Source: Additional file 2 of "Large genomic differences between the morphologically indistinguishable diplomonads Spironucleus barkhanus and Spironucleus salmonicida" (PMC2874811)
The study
The authors compare two closely related diplomonads, Spironucleus barkhanus (a commensal of wild freshwater fish) and Spironucleus salmonicida (a parasite causing systemic infections in salmonid fish). Diplomonads are flagellated protists of oxygen-poor environments; nearly all have double sets of nuclei and flagella. Most of the work is on expressed sequences, codon usage, sequence variation and genome size; the movies show the living organisms.

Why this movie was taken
It records the morphology of S. salmonicida, as a counterpart to a similar movie of S. barkhanus. The strain is ATCC 50377, first isolated from a muscle abscess in an Atlantic salmon and grown in axenic culture (TYI-S-33 medium). It was recorded with a 40x lens. The frames are a single greyscale view with no fluorescent marker or label mentioned; the type of contrast is not stated. There are 67 frames; the frame interval, scale and temperature during filming are not given, and no clock or scale bar is visible in the frames supplied.

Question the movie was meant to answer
What does a living S. salmonicida cell look like, in its shape and visible parts?

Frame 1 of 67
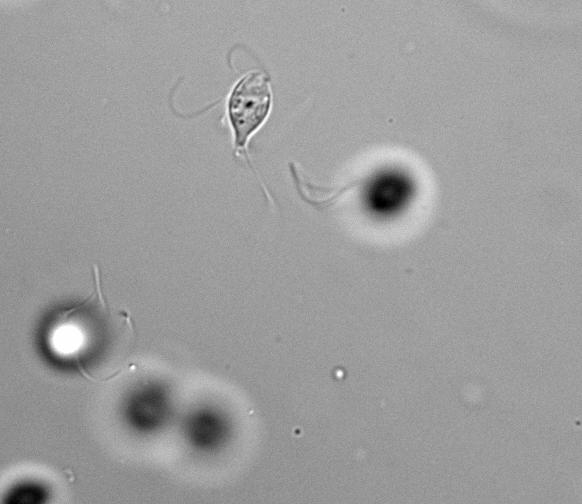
Spironucleus salmonicida is a free-swimming diplomonad, a cell built in duplicate. From other work, two nuclei lie side by side near the anterior end, six flagella emerge there in two groups of three, and two recurrent flagella run back through the cell and exit at the tail. Beating flagella drive swimming, and energy comes from oxygen-independent metabolism, with hydrogenosomes in place of classical mitochondria. Nothing is being perturbed; the movie asks what this body plan looks like in a living cell.

The one cell in focus is pear-shaped, with a broad, presumably anterior end tapering to a narrow tail, so its cytoskeleton is holding a polarised form. Long flagella arc from near the broad end and from its flank, while a thin, straighter one trails from the tail, as expected of a recurrent flagellum. Fewer than eight can be traced, probably because some overlap or lie out of focus. Dark granules or vacuoles dot the cytoplasm, but their identity, and the two nuclei, cannot be established here. Neighbouring cells sit at other depths, so their rounded outlines are not reliable shapes, although flagella extend from at least two of them. One still frame cannot show whether any flagella are beating.

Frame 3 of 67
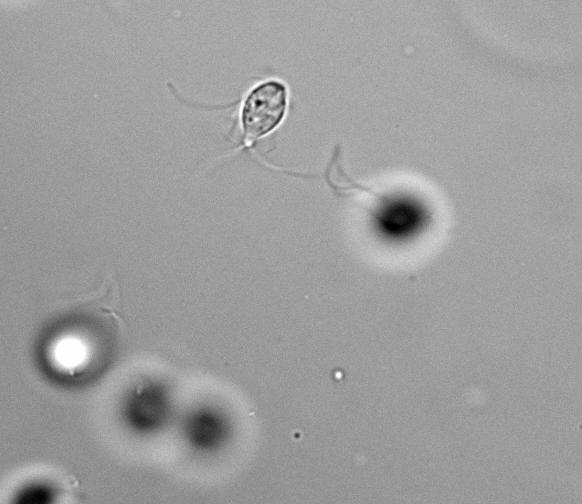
The flagella are beating, settling what the first still could not: those of the in-focus cell take new curves in each successive frame, and a neighbour's flagellar bundle unfolds and refolds. In other eukaryotes, such bending comes from dynein motors sliding the axoneme's microtubule doublets, fuelled by ATP. The unknown frame interval rules out a beat frequency.

The tail flagellum, nearly straight before, lengthens into view, then bends, and a second filament diverges from the tail tip. That fits the two recurrent flagella, although an anterior flagellum sweeping past could look similar.

The focused cell gains little ground, shifting by well under a body length, while its tail appears shorter and its main dark inclusion moves from mid-body toward one side. The body is probably rolling and tilting under uneven thrust; some true shape change or inclusion movement remains possible. A small particle beside the neighbour drifts the same general way but much less far than the neighbour itself, so fluid flow carries part of that displacement and beating probably adds the rest. The closely paired cells stay put.

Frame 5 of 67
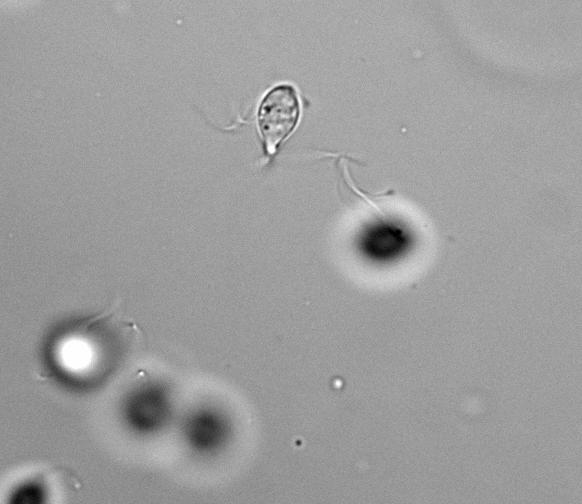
The in-focus cell is turning as a nearly rigid body while its flagella keep beating. Its long axis swings by roughly 10–15 degrees, and the two darkest inclusions swing with it at much the same spacing, so the cytoskeleton is probably holding the pear shape, with little sign of inclusions moving on their own. The flank flagella go from one long arc to a short curl, then spread into several branches, and a small dark projection stands out on the opposite anterior flank. This may be a flagellum seen nearly end-on, which would fit flagella on both sides, but it does not resolve two groups of three.

The neighbour's flagella now swing across the far part of the focused cell's long tail filament, which still runs back to the tail, only fainter near its root. The two cells' flagella therefore overlap or brush past each other, and the filament remains a good candidate for a recurrent flagellum, although contact cannot be judged from one focal plane. Small suspended particles shift the same way as part of both cells' displacement, so drift contributes; the neighbour moves farther than they do, probably by its own beating.

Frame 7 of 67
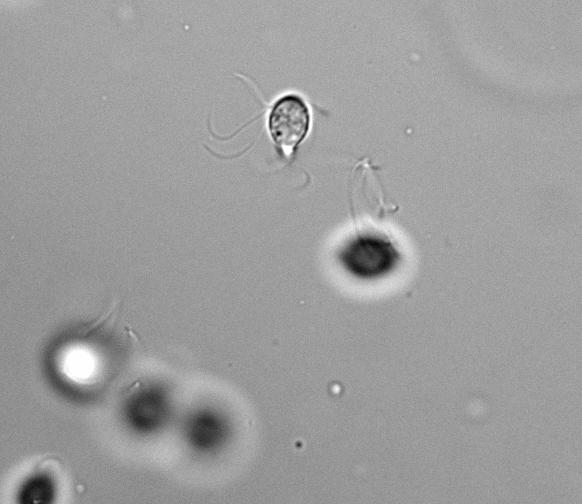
The in-focus cell now displays its flagellar plan best so far: three flagella fan out from one anterior flank, one reaching forward and two sweeping back in wide arcs, while the projection on the opposite flank lengthens into a short filament. This fits a group of three on one side and at least one flagellum on the other, though the full second triplet is unresolved.

The cell turns about another 10 degrees. Its foreshortened, rounder outline and the fading of one dark inclusion suggest tilting through the focal plane rather than contraction. Its centre shifts about twice as far as nearby particles, so beating probably adds to the drift, although the changing outline accounts for some of it.

A curled filament appears beside the tail, a candidate for a recurrent flagellum. The earlier long tail strand crosses the tips of the neighbour's flagella and extends a little beyond them, then fades to a faint line, probably by leaving focus. It began at the focused cell's tail, so it is better read as one of that cell's own flagella than as the neighbour's. The neighbour's flagella open into a loop as its body moves away from their tips, outpacing a nearby particle, so active thrust probably adds to the flow.

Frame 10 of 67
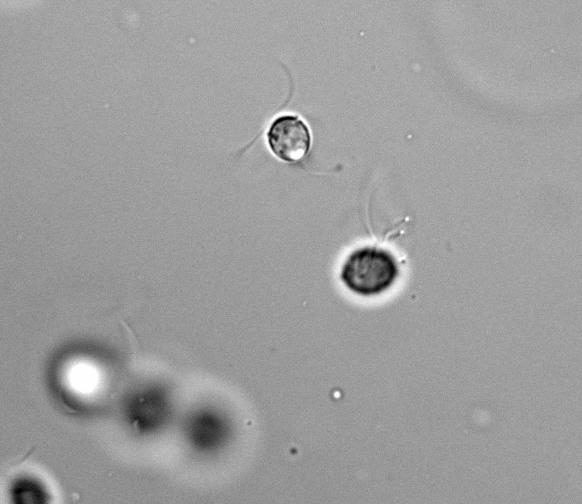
The in-focus cell is pitching in depth, and its pear shape is probably foreshortened rather than lost. Its anterior edge advances toward the tail much farther than the tail end moves, and the bright tail tip ends up overlapping the body as the outline goes from pear to nearly round over the first two frames, then stays so. Active contraction seems less likely, since the inclusions also change focus as expected for a tilting cell. The tail end moves about as far as the free particles, so turning, more than forward swimming, accounts for much of the apparent travel.

The curled filament now extends from the tail as one long, gently curved strand, strengthening its reading as a recurrent flagellum. Its dark tip may be bending along the viewing axis. The forward flagellum swings across the anterior end, while other flank flagella fade from focus.

The neighbour's body sharpens, probably because it moves toward the focal plane, and several flagella now clearly converge on one side of it. It again outpaces the particles, consistent with its own thrust.

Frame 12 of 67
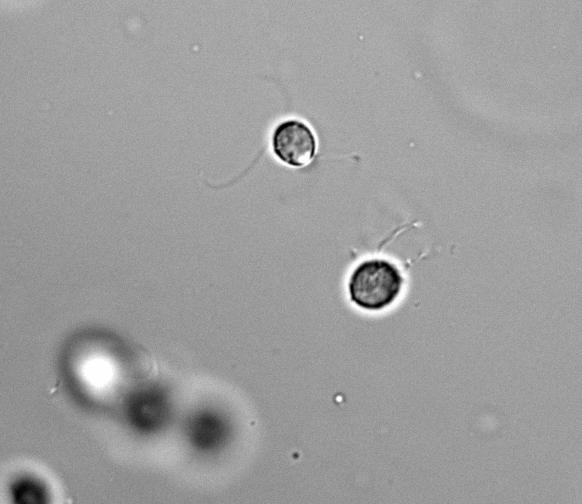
The in-focus cell is still beating its flagella but gaining little ground: its body moves about as far as the free particles, while the tail tip swings only slightly around it. The flank flagellum passes from a short, straight strand to a deep arc and then a shallower one, so a bend is probably travelling along it or out of the focal plane. The tail strand flips its curvature, then straightens, yet stays attached beside the tail tip, further supporting a recurrent flagellum.

The neighbour again outruns the particles, and its outline rounds as it sharpens, probably by tilting. Its flagella now appear at separate places around the body, weakening the earlier impression of a single-sided origin. Fine curved lines briefly cross the body; flagella sweeping over it explain them more easily than internal axonemes, though both remain possible.

Among the defocused cells, the bright-centred one lurches toward its pair, against the particle drift, implying active propulsion. The other two barely move and may be attached or resting on a surface.

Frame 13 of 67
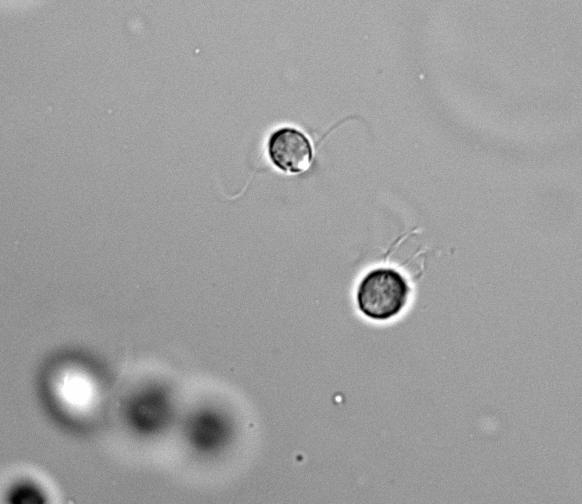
The bright-centred cell reverses its lurch and pulls away from the pair by roughly half a body length, crossing the slight particle drift. This again points to its own propulsion and shows it had not stuck to them. Of the flagella seen beside it last frame, only a faint arc on the side facing the pair can still be made out, so the stroke responsible cannot be identified. The pair stay fixed, as expected if they are resting or attached.

The in-focus cell now moves farther than the nearby particles and partly against their drift, so its beating probably adds some thrust. One flank flagellum goes from a shallow arc to a tight hook, consistent with a bend nearing its tip. Near the tail, the short strand gives way to a much longer arc while the forward flagellum disappears. That flagellum may have swept back, so the recurrent identity is less secure.

The neighbour again outruns the particles, its visible flagella gathered on the rear side, which partly restores the single-sided impression.

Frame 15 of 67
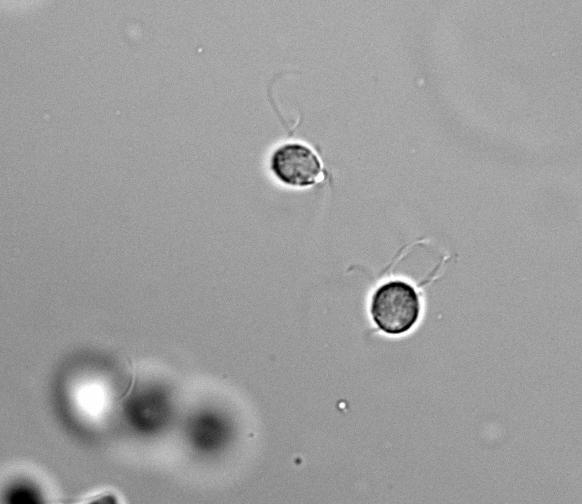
The in-focus cell pitches back toward the focal plane and regains its taper. Its bright tail tip, which had overlapped the body, now projects from one end of a lengthening outline, supporting foreshortening, not contraction, as the cause of the earlier round shape. A faint strand trails from that tip, renewing the case for a recurrent flagellum. On the flank, a long arc and a short strand meet at nearly one point, as flagella of one group would. The cell again moves farther than nearby particles, so beating probably contributes.

The neighbour also outruns them while its main flagella reshape into a wide loop with a separate hook. A short projection appears on the opposite side, possibly its tail or an emerging recurrent flagellum.

The bright-centred cell reverses again, moving toward the stationary pair beyond the particle drift, with a flagellum visible on its leading side. These reversals suggest an unsteady or turning stroke, though whether that flagellum pulls is unresolved.

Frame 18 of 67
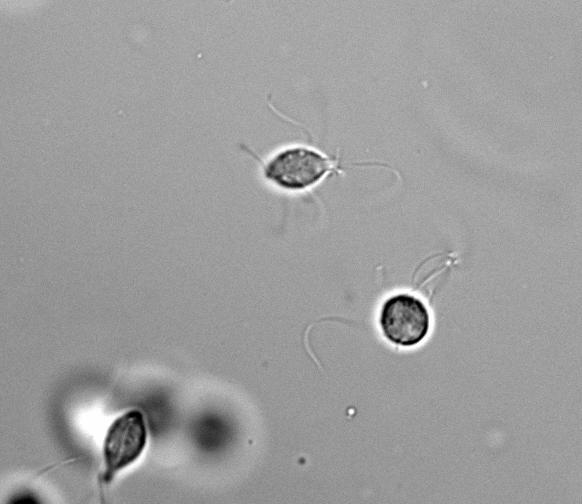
Another cell now swims in, giving the movie's clearest view of directed swimming. It advances about one body length in three frames, much farther than the particles drift, with its widest part forward and its narrow, dark-tipped tail behind. A strand trails from that tail; a second beside it could make the recurrent pair but may belong to another cell. A line along the body's long axis may be a recurrent axoneme: in this species the recurrent flagella do run inside the body along its length (PMC4863580). A surface ridge or an overlying flagellum would look similar.

The first in-focus cell lengthens into a spindle without outrunning the particles, so it is probably levelling into the focal plane. Its bright, pointed end can be followed through every frame from the earlier tail tip, so it is still the posterior, and midway two strands, one long and one short, leave it. Another flagellum rises close beside them, so a swept-back anterior one may be among the strands there. By the last frame about six flagella can be traced, one at the tail and the rest along both flanks and near the broad end, among the fullest displays yet of the duplicated plan.

The round neighbour's flagella gather with their tips together, while another long flagellum curves out from its opposite side, again arguing against a single-sided origin.

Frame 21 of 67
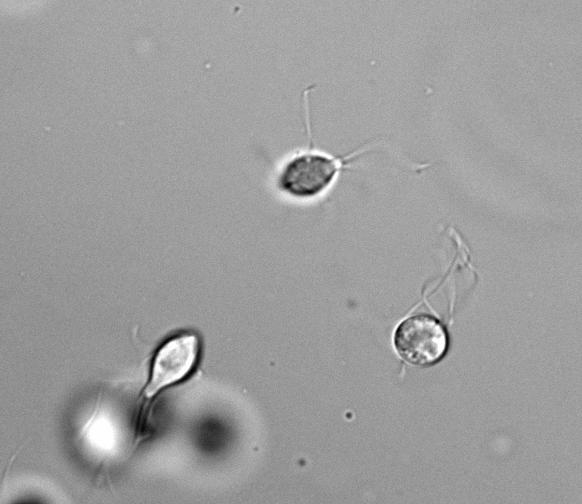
The swimmer keeps going blunt end first, advancing a little over one body length in three frames while nearby particles barely shift. Its tail draws out of the overlap behind it, and two nearly parallel strands trail from the tip, strengthening the recurrent-pair reading. Flagella also show along both flanks, as expected if the anterior groups sweep backward on either side. The body turns from dark to bright, but so do the round neighbour and a drifting particle within the same frames, so a shift of the focal plane explains this better than the swimmer's own movement in depth; the internal axial line is lost with it and cannot be confirmed as an axoneme.

The first cell now shows its plan well: two flagella diverge from its bright, pointed tail while four or so others spread from both flanks and the broad end. That matches the eight-flagellum layout of this species, six at the front and two at the rear (PMC13341783), though not every flagellum is resolved. The cell mostly drifts with the particles.

The round neighbour outruns them, its flagella crossing from at least two separate roots. This fits paired groups, without proving two triplets. The bright-centred cell, which had hovered beside the pair, has begun to slide past them with flagella on two sides.

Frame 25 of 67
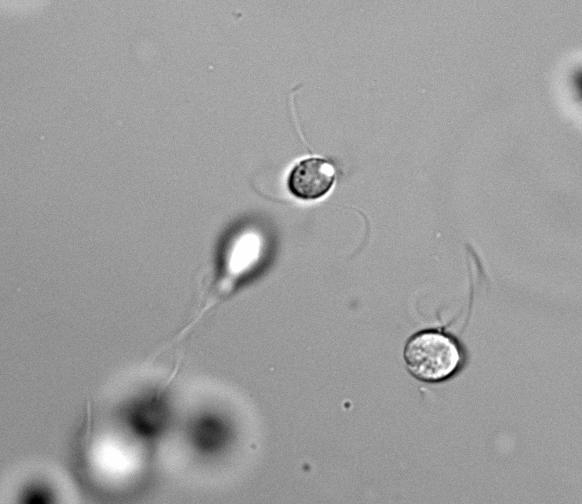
The swimmer sustains its course, covering a little under two body lengths in four frames at a fairly even pace, blunt end first, while nearby particles barely shift. Its long axis swings from side to side along the way, probably from yawing or rolling as flagellar thrust becomes uneven. Its trailing flagella bend and re-extend: a straight tail strand beside broad loops gives way to a kinked cluster, then to long, forking strands. More than two flagella therefore appear to reach behind the tail, so some are probably anterior ones swept back. Trailing position alone does not identify the recurrent pair, and one strand may belong to another cell.

The first cell still only drifts. Its bright posterior tip overlaps the body again as the outline rounds, fitting another tilt, while flagella arcing from opposite sides support duplicated groups.

The round neighbour moves away from its extended flagella, backs up slightly as they curl, then advances again. This hints at alternating thrust, though the power stroke is unresolved. The bright-centred cell leaves the pair's side, moving about a third of a body length away from a flagellum that trails behind it, farther than the particles, so it is swimming slowly.

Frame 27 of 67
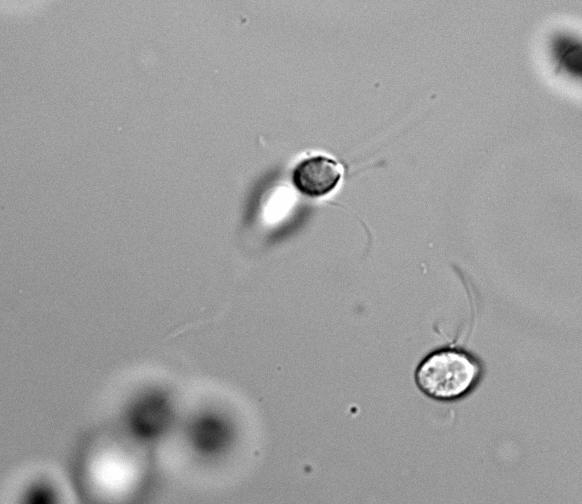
The swimmer holds its steady course, covering most of another body length at an even pace while nearby particles barely shift. It reaches the first cell and overlaps it while drifting further out of focus, yet the first cell keeps moving roughly with the particles. The two are therefore probably passing at different depths, although a light touch cannot be excluded. The swimmer's trailing flagella kink and then straighten into a faint strand far behind its tail.

The first cell tilts again: its bright tip shrinks against the edge and the dark inclusion leaves focus. A long and a short strand now diverge near that tip, supporting a recurrent pair, but the overlapping swimmer's anterior flagella could supply the longer one.

The round neighbour outruns the particles, away from its main flagella. Its outline grows oval with a slight point, perhaps its tail tilting into view, so its roundness probably reflects viewing angle. Another cell enters against the drift, indicating active swimming, and the bright-centred cell continues to slide away below the pair.

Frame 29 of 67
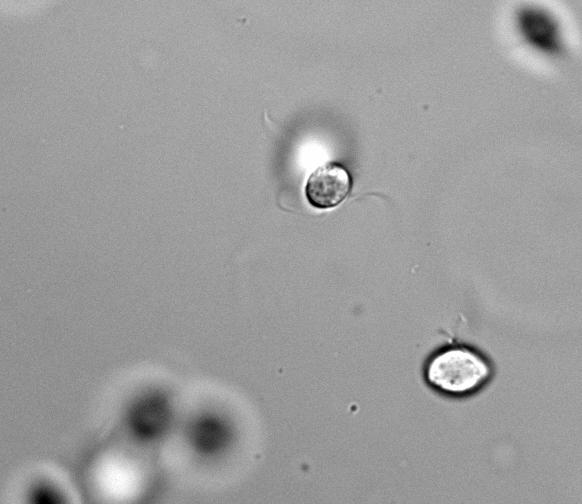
The swimmer passes the first cell and keeps going, advancing about another body length while turning in mid-course. A long trailing flagellum carries an S-shaped bend, then fades from view. The swimmer's body rounds and blurs, so it is probably pitching as it moves farther out of focus. The first cell shifts only a fraction of its length, first away from the swimmer's new heading and then partly back. Its own beating, the swimmer's wake or light contact could cause this.

The first cell now looks almost circular, its bright tip turning inside the outline and disappearing, as in an end-on view. The two strands near that tip vanish too, so their recurrent identity remains unproven.

The round neighbour's long flagella curl or leave focus as its body edges back toward their root, repeating the earlier hint of alternating thrust. One side sharpens to a point, supporting a hidden taper. The entering cell also leads with its blunt end, tail behind, making this the second clear example.

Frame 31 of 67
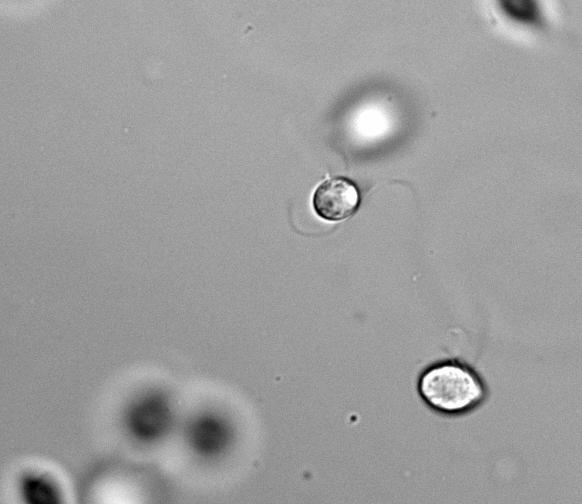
The swimmer moves clear of the first cell, gaining another body length against the particle drift with a fine tail strand trailing toward the cell it passed. The first cell is not dragged along: over the second step it moves the same way as the particles, so any contact left no lasting attachment.

The first cell stays nearly circular, probably still viewed close to end-on, with filaments on opposite sides of its rim. One side grows from a small loop into a wide arc; the other folds into a hook, then reaches outward again. Both sides are therefore beating, which supports flagellar groups on either side, although triplets are not resolved. Its bright internal patch moves to the rim, as a tilting or rolling body would show.

The round neighbour barely moves while its flagella are curled, then outruns the particles as faint strands appear behind it, again suggesting intermittent thrust. The second blunt-end-first swimmer leaves against the drift, and the bright-centred cell, having moved more than a body length since it left the pair, starts to pass out of view. The pair remains fixed, probably attached or resting.

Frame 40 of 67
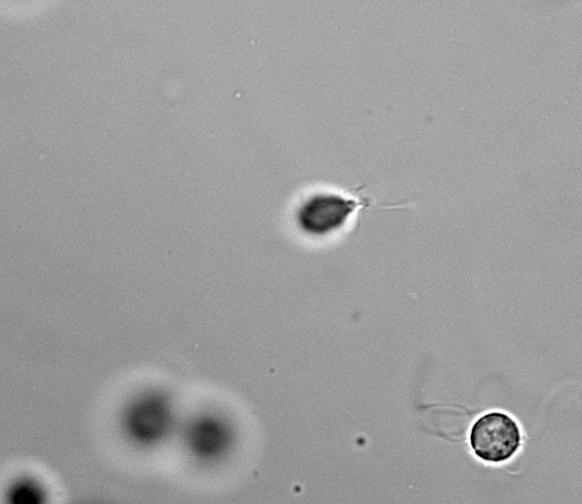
The first cell's pear shape returns as it rolls out of the end-on view. Its bright patch settles on one side of the rim, and a pointed tail emerges there within the last few frames. This supports foreshortening over rounding up, with the cytoskeleton keeping its taper. Flagella first spread to different sides, then two diverge near the tail; finally one long, straight strand trails from the tip beside shorter, kinked ones. This is among the better candidates for a recurrent pair. However, a strand near the tip points in very different directions in the last two frames, so swept-back anterior flagella remain possible. The cell wobbles but gains little beyond drift.

The round neighbour advances about one body length, again outrunning the particles. Its lemon-shaped outline, pointed at both ends, becomes circular and its granular cytoplasm sharpens, probably as it turns end-on. Flagella now surround much of the rim, with long loops on one side and arcs opposite, supporting bilateral groups.

The first swimmer moves steadily out of view. The pair stays fixed, still consistent with attachment or rest.

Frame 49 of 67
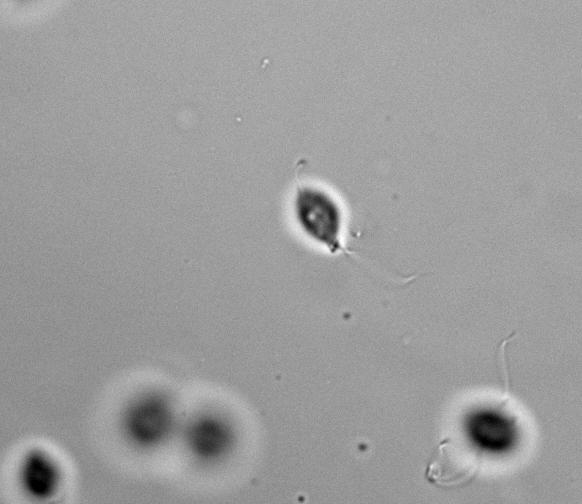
The first cell is turning on the spot, swinging its tail through roughly 70–80 degrees while its centre barely shifts. Uneven thrust from its beating flagella is a likely cause, though local flow could contribute. One long strand follows the tail tip around, bending, straightening and taking a terminal hook. Its continued attachment strengthens the recurrent-flagellum reading and eases my frame 40 doubt; the short strands beside it do not establish a second one. Midway through, arcs lie on opposite sides of the body, and a hooked flagellum later reaches forward, supporting bilateral anterior groups. The body lengthens toward a spindle, probably through tilting.

The round neighbour first moves away from its looped flagella, then reverses by roughly half a body length as they curl together into a hook. Nearby particles barely move, so this is probably active and again hints at alternating thrust. The shared curl suggests coordinated bending within one group, while a separate flagellum stands elsewhere on the body. Its dark, blurred oval outline probably reflects tilting and leaving focus.

The pair remains fixed.

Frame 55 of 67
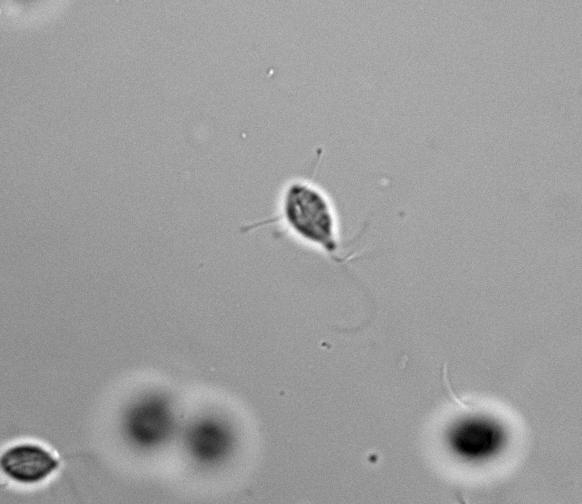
The first cell's tail now draws out narrow, and two long flagella diverge from its tip, one hooked and one kinked, each bending differently. This is the strongest evidence yet for a recurrent pair, although a later cluster of at least three strands shows that some may be swept-back anterior flagella. Flagella also reach out from the broad end and one flank. The cell stays put or slips slightly against the particle drift, so it is probably generating thrust, while a particle behind the tail moves farther than others, as flow from those flagella would cause.

A cell beside the fixed pair, present near the field's edge since the start, comes into focus as it turns, changing from a dark blob to a spindle with a pointed tail and trailing strands. Lines run lengthwise inside it for several frames, more persistently than in the first swimmer. They may be recurrent axonemes in the cytoplasm, though ridges of the cortex, which a related species supports with microtubules (PMC2386477), or nuclear edges remain possible.

The round neighbour beats flagella on opposite sides but gains little ground, moving farther from focus.

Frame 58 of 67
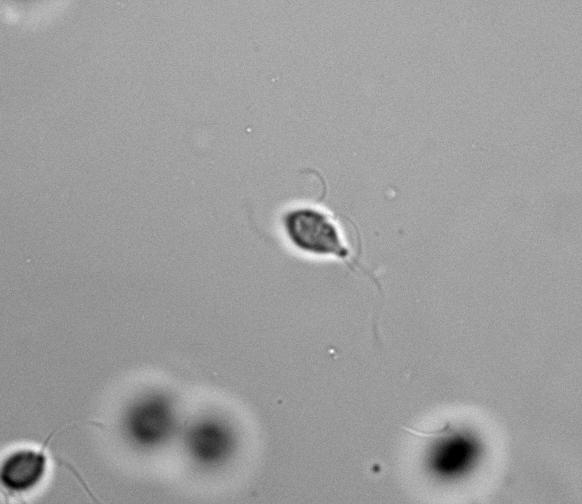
The cell beside the fixed pair now gives the best case for a recurrent pair: two long flagella stay at its pointed tail throughout and diverge clearly in the last three frames, bending separately. Its lengthwise internal lines fade as the body shortens and darkens, probably by tilting. Lines that depend on viewing angle could still be axonemes, but remain unproven.

The first cell swings its axis by 25–30 degrees, with a brief partial reversal, then slips tail-first farther than nearby particles drift, so its beating is probably adding thrust. The flagellum at its broad end alternates between straight and hooked in successive frames, suggesting a repeating beat; sampling is too sparse for its rate. Another flagellum sweeps back along the flank past the tail, directly supporting swept-back anterior flagella as the source of some extra strands there.

The round neighbour turns roughly 40 degrees and outruns the particles while one flagellum folds from an outward reach to a curve beside the body. The pair remains fixed.

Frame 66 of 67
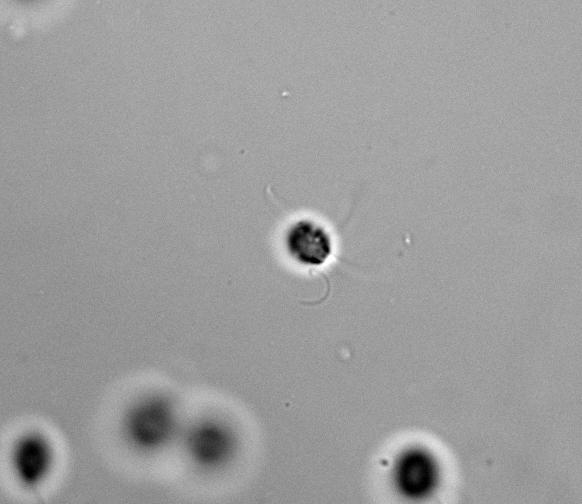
The first cell turns and then tips nearly end-on, so its final round outline is probably foreshortening again. Its tail first swings about 35 degrees, with several strands spreading from the tip. Midway, about five flagella can be traced: three around the broad end, on opposite sides, and two at the tail, one long and straight, one curved. That fits lateral anterior groups plus a recurrent pair, though swept-back anterior flagella could still supply a tail strand. As the taper disappears, flagella radiate around the rim while the cell's centre barely moves, so their beating is mainly accompanied by reorientation.

The cell beside the pair tumbles similarly: its two-flagellum tail disappears into a round profile, then a spindle re-emerges, pointing a new way.

The round neighbour travels nearly a body length against the particle drift, clear evidence of propulsion. It heads roughly toward the side where a flagellum had just shown, so its thrust is not always directed away from visible flagella. The pair stays fixed.

